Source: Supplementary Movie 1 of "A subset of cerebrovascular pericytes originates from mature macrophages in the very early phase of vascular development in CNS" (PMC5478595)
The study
The authors examine large phagocytic cells positive for CD31 and F4/80 (a macrophage marker) at the dorsal midline of the midbrain in embryonic day 10.5 mouse embryos, and ask what becomes of these cells while the first brain blood vessels form.

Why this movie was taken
It follows an individual cell continuously in culture, so that no time window is missed. EGFP-positive phagocytes were picked by hand from the dorsal midline of E10.5 Egfp transgenic embryos, chosen by location and shape, and placed on b.End5 cells, a mouse brain endothelial cell line. Green is EGFP, marking the embryo-derived cell; red is PKH26 dye, labelling the b.End5 cells. The paper interprets black spots in the EGFP cells as engulfed apoptotic cells. Single panel; projections of confocal z-stacks taken every 10 min at 37 °C; the printed clock (h:min:s) runs from 0 to 13 h. Scale bar 25 µm. No pericyte marker is shown in the movie.

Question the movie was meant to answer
How does a single embryonic phagocyte behave over several hours on brain endothelial cells, and what, if anything, changes in it?

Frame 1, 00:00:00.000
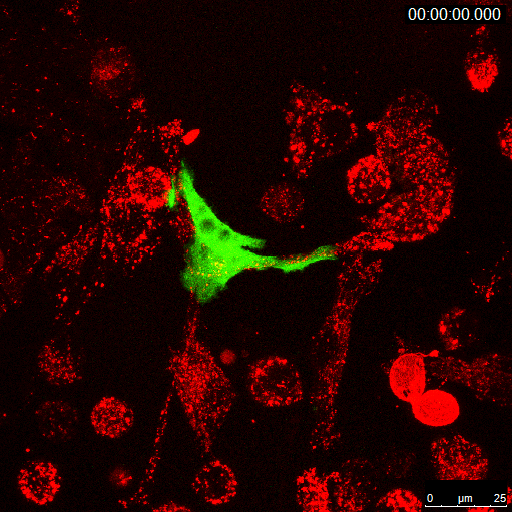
The embryonic phagocyte is attached to the brain endothelial cells and already spread out among them. Cells of this type, CD31- and F4/80-positive, sit at the dorsal midbrain midline around E10.5, when the first vessels are forming there. Macrophages in general clear dying cells by wrapping them in actin-driven membrane and digesting them in phagosomes that mature by fusing with lysosomes. Following one cell here tests whether it stays a phagocyte, moves, dies, or changes its form and contents when endothelium is its neighbour.

The cell has a broad body and several arms, one of which runs some 20 µm along an endothelial process, so it is probably using that cell as a substrate. EGFP fills the cytoplasm but is excluded from two round compartments about 3–4 µm across, which the authors read as engulfed apoptotic cells; a vacuole without a corpse would look the same. PKH26 puncta overlap the body and the arm, but in a projection they could belong to endothelial membrane above or below, or to material taken up.

The b.End5 cells do not form a closed sheet: some are stretched into spindles, while many are round and poorly spread. Contact with endothelium is therefore patchy, and the phagocyte has open ground to explore.

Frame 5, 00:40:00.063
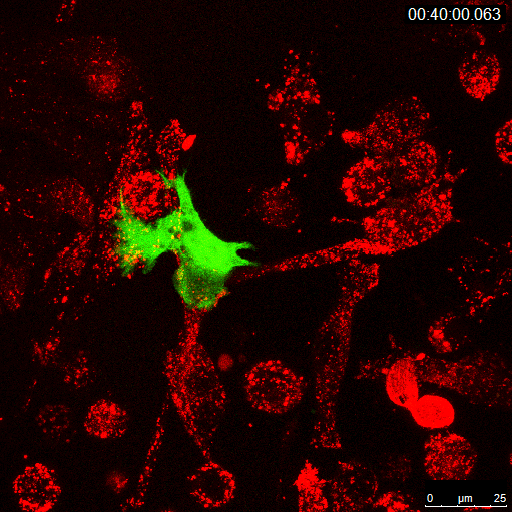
The phagocyte is redirecting its protrusions: it gives up its arm on one endothelial process and spreads around a rounded endothelial cell on its opposite flank. The arm shortens unevenly, re-extends slightly at 30 min, and is gone by 40 min apart from short spikes. The endothelial process stays in place, so that contact was temporary. On the other side, the phagocyte first probes along one edge of the rounded cell, mostly withdraws, then pushes out a broad lamella along another edge, advancing about 12 µm in the last 10 min. That speed suits Rac/Arp2/3-driven actin assembly, with myosin probably pulling in the arm, though neither is labelled.

The lamella curves partway around its neighbour, but the neighbour is not enclosed, so this could be crawling as easily as a phagocytic cup. The main body hardly travels. EGFP-excluding compartments persist and shift toward the new lamella, probably carried with the cytoplasm; digestion is not evident.

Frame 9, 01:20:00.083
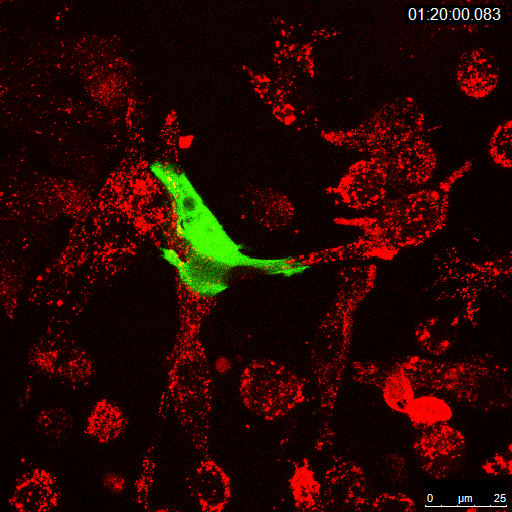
The phagocyte reverses its choice: it re-extends along the endothelial process it had left and withdraws the lamella that had curved around the rounded neighbour. The new arm starts as a spike at 50 min, surges about 20 µm over the next 10 min, then falls back by roughly half and holds a shorter contact. The earlier note's "gives up" was therefore too final; the cell samples this process repeatedly, probably through bursts of actin assembly followed by myosin-driven retraction.

The lamella narrows and is reduced to a stub by 1:20, leaving the neighbour outside. That favours crawling or an abandoned attempt over successful engulfment. In the last 10 min a broad lobe instead advances about 10 µm along that neighbour's other side, so the phagocyte is now elongated between endothelial contacts.

A compartment about 4 µm wide that excludes EGFP ends up in this lobe, probably carried by cytoplasmic flow. The others change in visibility, but a projection cannot distinguish digestion from movement in depth.

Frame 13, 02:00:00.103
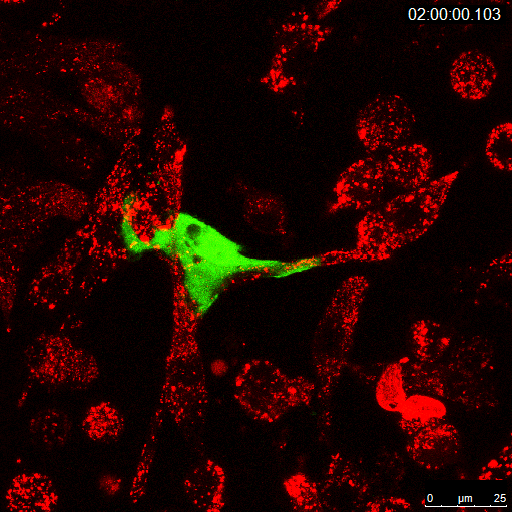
The phagocyte switches sides of its rounded neighbour again, and this time the hold lasts. Between 1:20 and 1:30 it pulls back the lobe along one flank by about 15–20 µm while the stub on the other side regrows under the neighbour. The near-simultaneous exchange suggests that the protrusions compete for a limited pool of actin regulators or membrane tension, though neither is measured here. The new lamella then curls up the far flank as a thin sheet and is still there at 2:00. The earlier "abandoned attempt" was therefore premature, but the neighbour remains open on one side, so crawling and a phagocytic cup both stay possible.

The cell also keeps its arm on the endothelial process, which slips back briefly and then lengthens, and tapers a third extension along an endothelial spindle. It is becoming anchored to several endothelial surfaces rather than migrating. The large EGFP-excluding compartment is drawn back toward the body with the retracting lobe and keeps its size, giving no sign of digestion.

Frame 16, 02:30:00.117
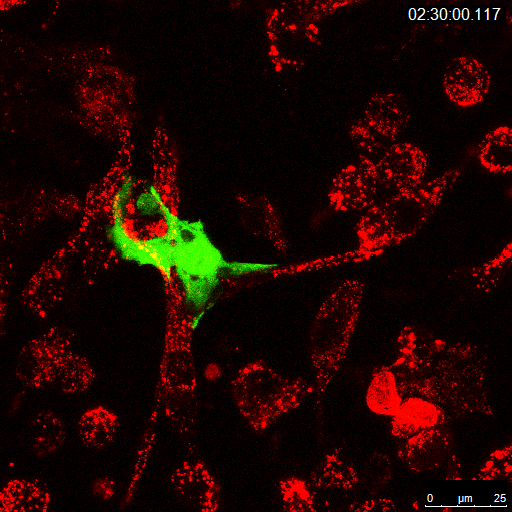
The phagocyte is now wrapping its rounded neighbour from both sides, which favours a phagocytic cup over simple crawling. The sheet on the far flank holds, and by 2:20 a second protrusion has pushed about 10 µm up the near flank. By 2:30 the far arm has lengthened too, so the pair forms a deep cup still open by roughly 8 µm. This is not completed engulfment, and clasping a living cell would look similar.

The arm on the endothelial process meanwhile thins and shortens by about 10 µm, consistent with actin and membrane being redirected to the cup, though neither is measured.

The neighbour's PKH26-rich material gathers at the cup base, perhaps because the cell is being squeezed or is rounding up. Overlap there could be uptake or only stacked membranes. A weakly EGFP-positive ball, about 6 µm wide, appears near the opening, probably a phagocyte lobe or bleb arching over the neighbour. The large EGFP-excluding compartment persists.

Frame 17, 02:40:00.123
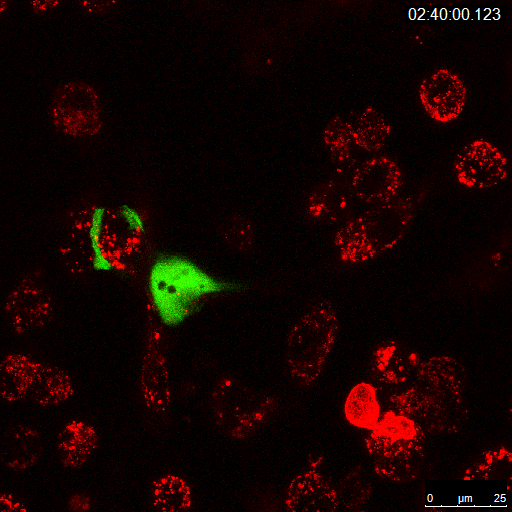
The phagocyte probably keeps its clasp on the rounded neighbour, and this interval mainly reveals the height of that clasp. The imaged depth has changed: flat endothelial processes fade across the field while rounded cells stay sharp, and all cells are displaced together, so the phagocyte's apparent drift is mostly not migration.

At this level, probably farther above the substrate, two EGFP-positive strips still flank the neighbour, the far one nearly 20 µm long. The phagocyte's arms therefore seem to climb its sides as walls, as in a phagocytic cup or a firm embrace. A dark gap of over 10 µm separates them from the body, but the bridge probably lies out of depth; real severing cannot be excluded. The neighbour remains open between the arms, and the ball is absent, weakening the idea that it was a lobe arching overhead.

Two EGFP-excluding compartments, each about 2.5 µm, now show in the body. They may be different phagosomes or other levels of the earlier one, so they are not evidence of division or digestion.

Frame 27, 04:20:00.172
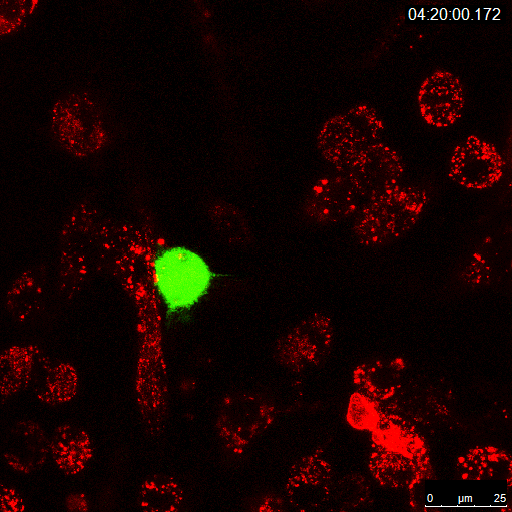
The phagocyte releases its endothelial partners and then abruptly rounds up. By 2:50 it has reached a second endothelial cell roughly 50 µm away, joined to the body by a faint thread, and at 3:00 it cups that cell while its clasp on the first neighbour is down to a sliver. The distant hold loosens by 3:10 and is gone by 3:30; the sliver lasts until 4:00. Both endothelial cells remain outside it, so these were probably exploratory embraces or failed cups; this weakens the earlier preference for phagocytosis. Focal depth may affect when the arms appear and fade.

Through 4:00 the body stays triangular, pressed against the spindle-shaped endothelial cell. At 4:10 it pulls in its corners, and by 4:20 it is a brighter ball about 17 µm wide with a thin spike and short fringes, probably retraction fibres. Myosin-driven cortical contraction with loss of adhesion would explain this; entry into mitosis is plausible, but no chromosomes are labelled, and stress or early death remains possible. The EGFP-excluding compartments, sharp until 4:00, are reduced at 4:10 and 4:20 to a shallow dim patch near the rim. EGFP is close to saturated in the thicker ball, so they are probably veiled rather than digested.

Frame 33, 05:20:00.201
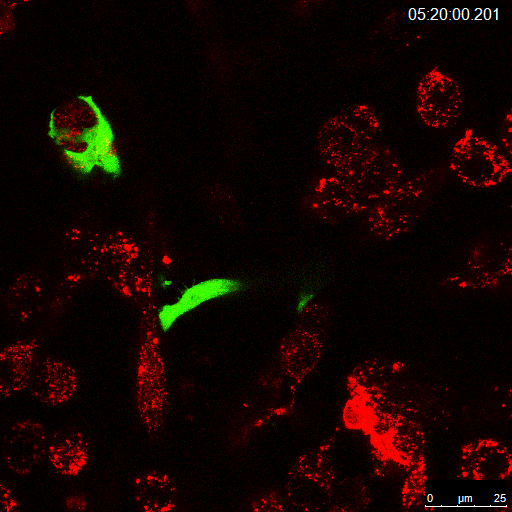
The phagocyte has very probably divided, so the earlier rounding is best explained as mitotic rather than stress or death. The ball becomes two-lobed by 4:30, respreads with a cleft by 4:40, and by 4:50 there are two EGFP-positive bodies with only a faint, blurred streak between them, as sisters drawing apart might leave. Chromosomes are unlabelled and cytokinesis itself falls between frames, so a second cell entering from another depth is not strictly excluded.

The EGFP-excluding compartments come through the rounding. Two, about 2.5–3.5 µm wide, are sharp again at 4:40. The daughter that stays by the spindle-shaped cell carries one of about 3.4 µm at 5:00 and one of about 3 µm at 5:10. By 5:20 only a faint dip is left. That fits inheritance of phagosomes, but sudden digestion cannot be told from movement in depth.

Both daughters quickly resume exploring. One advances its front about 30 µm in ten minutes to a rounded endothelial cell, leaving a trailing strip behind, and by 5:00 has wrapped much of it. That clasp persists, but engulfment is not shown, and the endothelial cell keeps its size and PKH26 signal. The other thins, then respreads around a roughly 7 µm EGFP-free space at 5:10. This opens by 5:20, favouring a transient cup or loop over a sealed phagosome. It is then a curved strip, with a detached-looking patch at another endothelial cell, probably its arm tip joined out of depth.

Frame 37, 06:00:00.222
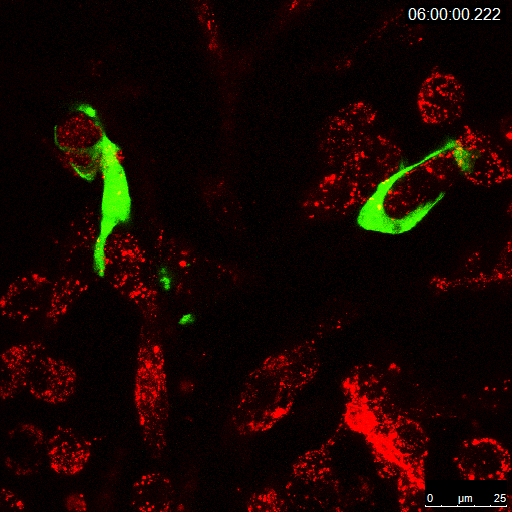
The daughters now behave as independent, motile cells. The one beside the spindle-shaped endothelial cell very probably crosses about 60 µm between 5:20 and 5:30 and cups a cell in another endothelial group. The move itself falls between frames, but its path passes the patch seen earlier, supporting that patch as its leading tip. Two small EGFP-positive fragments stay near its old site, probably membrane torn from its rear or retraction remnants. It then slows and stretches one arm along its partner, reaching the next endothelial cell by 6:00, while the shorter arm withdraws and regrows. The cup stays open, favouring contact-guided spreading over engulfment.

Its sister keeps thin sheets around the rounded cell but shifts its bulk away, bridging about 50 µm to a second endothelial contact. The waist at 5:40 fills in again by 6:00, so it is not another division. The clasped cell keeps its size.

The cargo-like compartments are now much less distinct. The daughter in the endothelial group shows only a shallow dim patch about 2 µm wide at 5:40 and 6:00, and its sister shows none that is clear. Digestion, dilution between daughters and depth cannot be separated.

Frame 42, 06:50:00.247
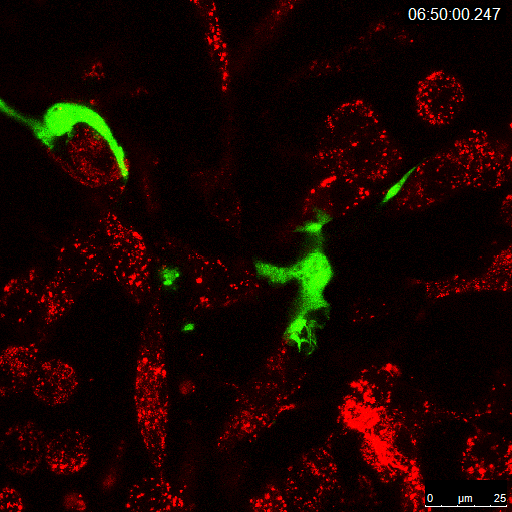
Both daughters relocate by reaching out, anchoring and hauling in the rear, but on different schedules. The one in the endothelial group first tests both ends: its shorter arm retracts by 6:20 while the far end spreads over the next cell, and at 6:30 both ends are broad. It then drops the far contact and sends a faint process into open ground. By 6:50 its body lies about 45 µm away, branched, with a lacy end at another endothelial cell, probably ruffles or small membrane cups. A sliver about 15 µm long at its old partner is probably its trailing tail, torn off or joined out of depth. The speed implies strong rear contraction, though a shift in imaged depth may sharpen the jump.

Its sister pulls back from its second endothelial contact by 6:10, extends an arm beyond the field by 6:20 and gathers into a crescent over the clasped cell by 6:50. That partner, now more oval, stays uncovered on one side and shows no shrinkage, so a long-lived embrace fits better than engulfment.

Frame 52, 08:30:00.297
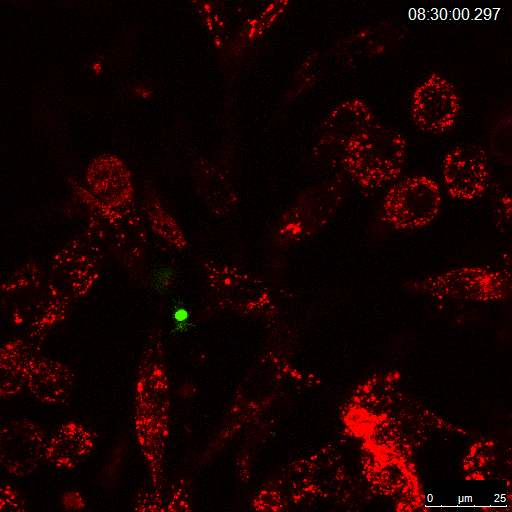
Both daughters abandon their endothelial partners and migrate out of view, so these embraces were long but reversible. The sister first swings its bulk to the opposite flank of its partner at 7:00 and back by 7:10, has let go by 7:20, and crosses the field edge from 7:30, with a last sliver showing at 8:10. Its former partner is intact, PKH26-positive and more compact, perhaps relaxing after being stretched; this argues strongly against engulfment.

The other daughter covers nearly 40 µm by 7:10, crawls along an elongated endothelial cell, and leaves past the opposite edge, where its tip is last seen at 7:50. Its sliver at the old partner is gone by 7:00, consistent with a tail hauled in. A few bright PKH26 puncta lie within its outline beside tiny vacuoles at 7:00, and similar ones lie in its body at 7:10. It may have nibbled off or taken up endothelial membrane, but overlap with endothelium in the projection is possible. Absence of the daughters therefore means departure, not evident death.

The fragment left near the spindle-shaped cell now looks less like an inert scrap. It brightens by 7:20, stays lobed, and by 8:30 is a smooth ball about 4 µm wide with fine radiating threads, probably filopodia or retraction fibres. A cytoplast with a working actin cortex would fit, but an apoptotic body or part of a cell at another depth remains possible.

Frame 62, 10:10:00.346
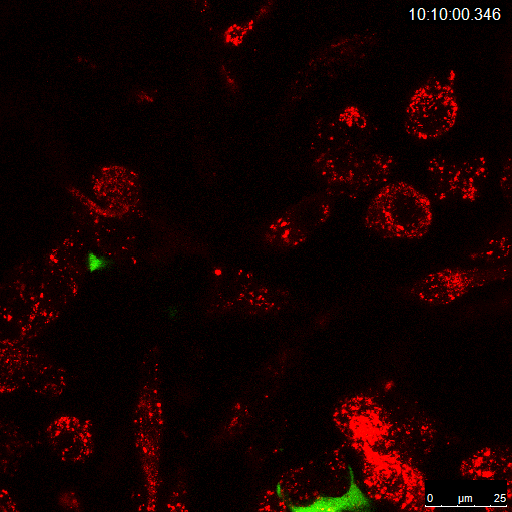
An EGFP-positive phagocyte comes back into view and again cups an endothelial cell, so leaving did not end this behaviour. It first shows at the field edge at 10:00, beside the PKH26-rich cluster, and by 10:10 has a broad base and two thin arms along opposite sides of a cell roughly 20 µm wide. It enters about 20 µm from where the faster daughter left by the same edge, so it is more likely that cell than its sister, which left by another side; another EGFP-positive cell is still possible. The cup is open, so engulfment is not shown.

The ball near the spindle-shaped cell stays put and shrinks to a flickering speck, weakening the idea of a vigorous cytoplast; breakdown or depth could explain this. A separate faint patch beside it is fading by 8:40, and from 9:20 a patch stands about 20 µm away near the endothelial group, becoming a bright triangle at 10:10. It is probably a motile fragment or the tip of a cell out of depth.

Several rounded endothelial cells are meanwhile broadening or losing their smooth outline, and one extends a spike, consistent with gradual spreading.

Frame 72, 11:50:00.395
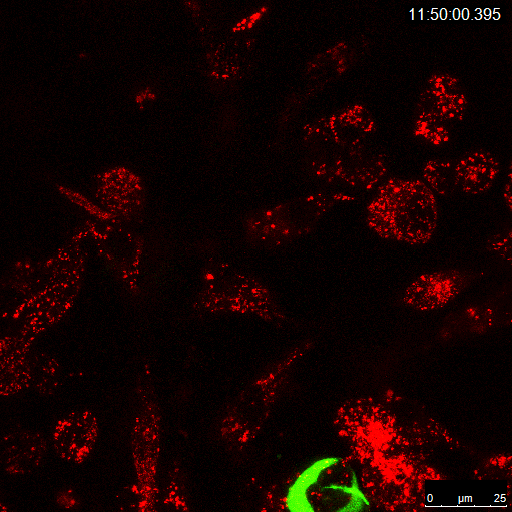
The returning phagocyte stays with its endothelial partner for at least 100 minutes and keeps remodelling its grip. Its two thin arms climb the partner's sides by 10:30, and at 10:40 they curl into a nearly closed ring. From then its bulk swings back and forth around the cup every 10 to 20 minutes: over the top and the flank nearer the PKH26-rich cluster at 10:50, over the top at 11:10, into the opposite flank as a thick crescent at 11:20, thin and spiky at 11:30, back over the top at 11:40, and a broad crescent again at 11:50, facing a branched arm with a spike reaching inward. It is therefore crawling over its partner rather than closing steadily on it. At times its sheets split the EGFP-free space in two.

A gap of roughly 6 µm remains, and the cup's base lies beyond the field, so sealing is not shown. PKH26 puncta are fewer inside the cup than at 10:10, so tightening, partial uptake or a change in depth are all possible. EGFP brightening probably reflects thicker cytoplasm.

The bright triangle fades by 10:30, and the speck fades after 11:20, consistent with breakdown or movement out of depth.

Endothelial spreading continues, with one cell near the phagocyte now a clear spindle. A round endothelial cell becomes elongated and waisted by 11:50; division is possible, but so is a shape change.

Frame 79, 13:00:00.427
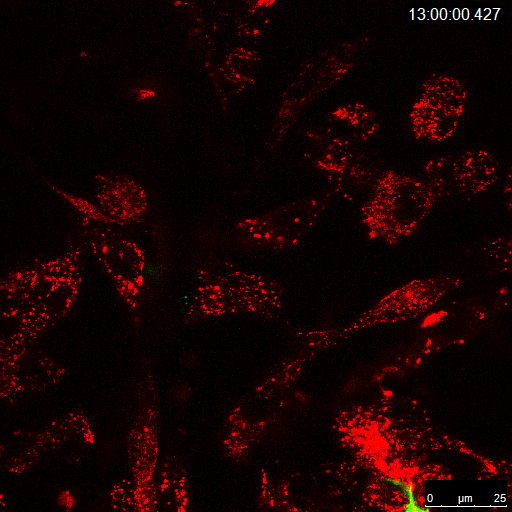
The phagocyte ends the movie still testing and releasing endothelial partners. Its cup recedes by 12:00 and is almost out of view at 12:10, yet at 12:20 a nearly closed ring about 25 µm across stands there again. By 12:30 only a single stout arm is left at the field edge, and a thin trace after that, so no sealed engulfment is shown; exit past the field edge or a depth change could explain the gaps. By 13:00 a thin, branched EGFP-positive process reaches about 10 µm along the PKH26-rich cluster, probably the same cell probing a new contact. Faint EGFP traces beside the central endothelial cells may be remnants or out-of-depth cells.

The endothelial cells keep spreading: one oval cell becomes a spindle whose tail meets another's tip, and a round one flattens into an arc. The waisted cell is a single oval again, so the suggested division is not supported.

Overall, the phagocyte very probably divided, and its EGFP-excluding compartments survived the rounding and were then sharp in one daughter before fading. Digestion was not directly seen, and no marker here reports a change of identity.

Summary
The embryonic phagocyte works as a restless explorer of endothelial surfaces: it extends thin sheets and arms, holds a neighbour, then lets go and pulls in its rear, probably through alternating actin assembly and myosin contraction. From 0:00 to 2:40 its body stays nearly in place, with EGFP-excluding compartments inside, while its protrusions switch between an endothelial process and a rounded endothelial cell, which they partly clasp. It lets go of a distant partner by 3:30 and keeps only a sliver on the first until 4:00. It rounds up at 4:10–4:20 and is replaced by two EGFP-positive cells at 4:50, so it very probably divided. Both daughters resume clasping and migrate separately. One holds an endothelial cell from 4:50 to 7:10 and then leaves it intact; both pass the field edges between about 7:30 and 8:10. An EGFP-positive cell, probably a daughter, returns at 10:00 and again cups an endothelial cell, swinging its bulk around it before pulling away. Meanwhile many b.End5 cells spread and elongate.

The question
The movie answers the question partly. Behaviour is clear: the cell is alive, motile and repeatedly embraces endothelial cells (2:00, 5:20), with no completed engulfment shown. Two things change. One cell very probably becomes two (4:20–4:50), which agrees with the authors' caption that the cells proliferate. The EGFP-excluding compartments, sharp until 4:00, are veiled in the ball and sharp again at 4:40. One daughter still carries a compartment of 3–3.5 µm at 5:00 and 5:10, and only shallow dips remain afterwards (5:20–6:00). Loss of cargo therefore does not coincide with the rounding; it follows by up to an hour, and clearance, dilution or imaging depth could explain it. Shapes become more elongated or curved at times, but reversibly. The caption also reports transdifferentiation to pericytes; without a pericyte marker, and with the cells out of view from about 8:10 to 10:00, this movie cannot show a change of identity.

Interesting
A phagocyte still carrying apparent cargo very probably divides and passes some of it on. In macrophage-like cells, inert beads are shared between daughters by chance, whereas ingested yeasts can be sorted into one daughter when their phagosomes fuse (PMC2535564). Either could apply here, since only one daughter shows clear compartments. The compartments hold no extra PKH26, so their contents were probably not freshly eaten labelled endothelium. I am fairly confident of division and of compartments afterwards, but not of how they fade. Labelled histones with a pH-sensitive corpse dye would test this.

The daughters clasp intact endothelial cells, one for more than two hours, and then release them. This could be failed phagocytosis, recognition of living cells, nibbling of membrane, or an early form of the wrapping contact that perivascular cells make. The reversible clasping is clear; its meaning is a guess. Phosphatidylserine reporters, blocking of engulfment receptors or adhesion molecules, and non-endothelial partners would separate these.

A small EGFP-positive fragment stays behind after a daughter's rapid move (5:30), becomes a ball with fine radiating threads by 8:30 and later fades. It could be a short-lived cytoplast or an apoptotic body, with low confidence. Membrane, nuclear and caspase reporters in deeper z-stacks would tell.

